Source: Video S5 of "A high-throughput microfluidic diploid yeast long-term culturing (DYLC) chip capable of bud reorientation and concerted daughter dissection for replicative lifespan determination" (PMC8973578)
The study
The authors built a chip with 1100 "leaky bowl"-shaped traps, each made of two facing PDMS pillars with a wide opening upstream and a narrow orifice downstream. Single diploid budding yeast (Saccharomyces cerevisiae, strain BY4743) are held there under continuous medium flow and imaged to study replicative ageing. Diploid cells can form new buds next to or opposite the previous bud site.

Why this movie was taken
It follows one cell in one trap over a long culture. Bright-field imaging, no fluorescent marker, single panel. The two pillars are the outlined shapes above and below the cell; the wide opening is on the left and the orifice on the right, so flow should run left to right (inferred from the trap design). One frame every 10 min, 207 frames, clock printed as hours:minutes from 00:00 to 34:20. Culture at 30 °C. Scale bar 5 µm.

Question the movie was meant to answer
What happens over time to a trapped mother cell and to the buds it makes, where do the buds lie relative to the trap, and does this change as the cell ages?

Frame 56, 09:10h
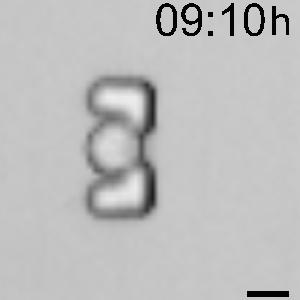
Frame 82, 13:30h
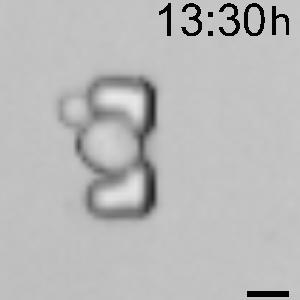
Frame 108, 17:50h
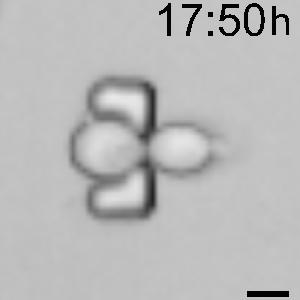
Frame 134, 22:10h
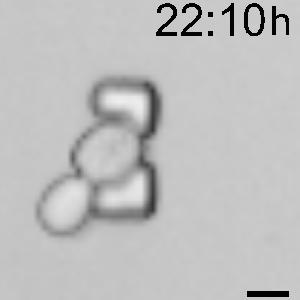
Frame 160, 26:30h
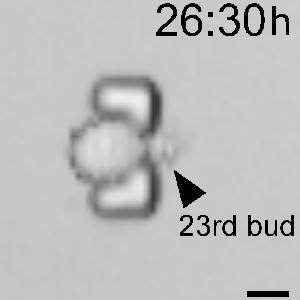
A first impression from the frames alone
Upstream daughters become more elongated late in the mother's life. Seen in frames: at matched times after marking, early upstream buds are nearly round or mildly oval (6th at 06:50, 8th at 08:40, 12th at 13:40; length/width roughly 1.2). The 19th, 20th, 22nd, 24th and 25th are clearly elongated (22:30, 23:30, 25:30, 28:20, 30:20; roughly 1.4-1.7 by eye). These buds grow outside the orifice, so moulding by its walls is not a simple explanation, and the notes do not report the trend. Established: late elongated daughters are known in one of the ageing routes described in haploid yeast, linked there to loss of rDNA silencing. Inference: this diploid may have entered a similar route several divisions before her cycle slowed, or the switch from apical to isotropic bud growth came later in each cycle. Tilt out of the focal plane and one-sided contact with a pillar could mimic part of it.

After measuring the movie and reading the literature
One ageing diploid yeast mother's buds became longer
In one ageing diploid yeast cell, the five daughters measured from the 19th on, growing on the open side of the trap, looked longer for their width 30-40 minutes after appearing than the five measured before; whether age caused this is untested.

What could not be tested comes first. There is one mother, one focal plane and no molecular marker, so neither age as the cause nor any mechanism can be settled. The other movies opened last seconds.

A diploid yeast mother sits in a flow trap for 34 hours and makes 26 buds. Ten grow on the upstream side, clear of the narrow orifice, and I measured all ten. At 30-40 minutes after marking, the five up to the 18th have a length-to-width ratio of 1.09-1.29 and the five from the 19th on 1.40-1.64. A second outline ranks them similarly. Upstream width does not rise with age.

Several measurements weaken this. At 50-60 minutes the trend in ratio is not significant, because buds 6 and 16 lengthen before leaving. Length alone is only borderline at 30-40 minutes. At equal area, larger late buds are mostly longer than buds 8 and 12, but buds 6 and 19 blur the line, and smaller buds overlap. The 16 downstream daughters grow both longer and wider with age; their ratio is borderline, and the last bud is shorter again. This is a step with exceptions in one cell.

Could it be a viewing effect? Partly. The channel is 8 um high. One daughter's apparent length went from 53 to 70, 61 and 68 px within 40 minutes at steady width, too fast and reversible for growth. Early buds seen end-on should overlap the mother, but the gap between outlines is similar early and late. That argues against strong tilt, if the neck is at the bud's pole; moderate tilt remains possible. Buds on the lower side are longer, and more late buds lie there, though the upper-side buds also rise.

Age and clock time are the same axis here. Buds made by young daughters late in the movie are also elongated, through inheritance or through a change in conditions. Loss of rDNA silencing and a delayed switch from apical growth are untested ideas.

The paper does not report daughter shape in the text, Figures 3-7 or supplement text I read. Its Fig. 5A shows a second mother whose last two upstream daughters are long, but whose 5th and 15th are oval as well: a mixed match by eye.

The nearest paper opened, PMC10415209, states that yeast ageing routes differ in morphology. The original haploid papers and a 2018 diploid study could not be read. What remains is a stage-matched, single-mother measurement in a diploid: an example of a known kind, worth counting over the authors' 786 recorded lifespans.

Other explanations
1. Tilt or posture in the 8 um high channel explains most of it; about 20%. FOR: daughter 23 reads 53 x 39, 70 x 38, 61 x 41 and 68 x 41 px at frames 183, 185, 186, 187, too fast and too reversible for growth. Bud 16 jumps from 39 x 34 to 52 x 37 px in 10 min as its focus changes. AGAINST: an end-on bud should overlap its mother in projection, yet outline gaps are alike early (8, 12, 16: 6-18 px) and late (22, 24, 25: 4-17 px). This assumes the neck is at the bud's pole; moderate tilt is not excluded.
2. Pillar contact or side of trap; about 10%. FOR: lower-side buds are longer, and 3 of 5 late but 1 of 5 early buds are on that side. AGAINST: upper-side buds also rise.
3. Culture time, medium or flow rather than mother's age; about 10%. FOR: age and clock time cannot be separated in one cell; granddaughters from young daughters are elongated too (1.33-1.53 for the 15th daughter's bud, 1.20-1.67 for the 23rd's). AGAINST: the latest bud, 26, is shorter again. Inheritance by the granddaughters is equally possible.
4. Larger mothers making larger buds: contributes, most clearly downstream where width rises too; does not predict the higher AR of 4 of 5 late upstream buds in the larger area class.
5. Segmentation artefact: unlikely for grown buds; seed-jitter SD is 0.10 or less. Arrows do disturb some early-stage frames.

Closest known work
Nearest opened: PMC10415209 (Bio Protoc 2023), keyword passages. It states that single yeast cells take two divergent ageing trajectories 'marked by distinct morphological features' (citing Li 2017 and 2020, Jin 2019, Paxman 2022), one with diminished rDNA silencing. Same: age-linked morphology in single trapped mothers. Differs: the passage does not specify daughter elongation and gives no diploid measurement. Left as new: stage-matched shape of one diploid's upstream daughters.
Original haploid reports: searched, not found, not read; that one route gives long and the other small round daughters is from memory.
PMC3493551 (2012), opened for keyword passages: haploid ageing chip, longer late budding intervals; no daughter-shape passage found.
Sarnoski 2018 (diploid): seen only as a reference, search did not return it; it could already contain this.
PMC8973578 (source), opened: daughter shape not reported in what I read.

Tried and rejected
Matching at 50-60 min: the AR trend loses significance. Matching small buds by area: overlap. Bud 18 at frame 128: a second cell lies beside it, gap 27 px, yet this frame is in its 30-40 min median; frame 127 alone gives 1.17, which does not change the order of the groups. Arrow-touched frames 125, 126, 169, 170 distort the contour. Strong end-on tilt as sole cause: tested through the outline gap, not favoured, not excluded in moderate form. Axis alignment: same early and late, uninformative. Orifice moulding cannot shape upstream buds. Fig. 5A judged by eye only; the figure was not available to the script.

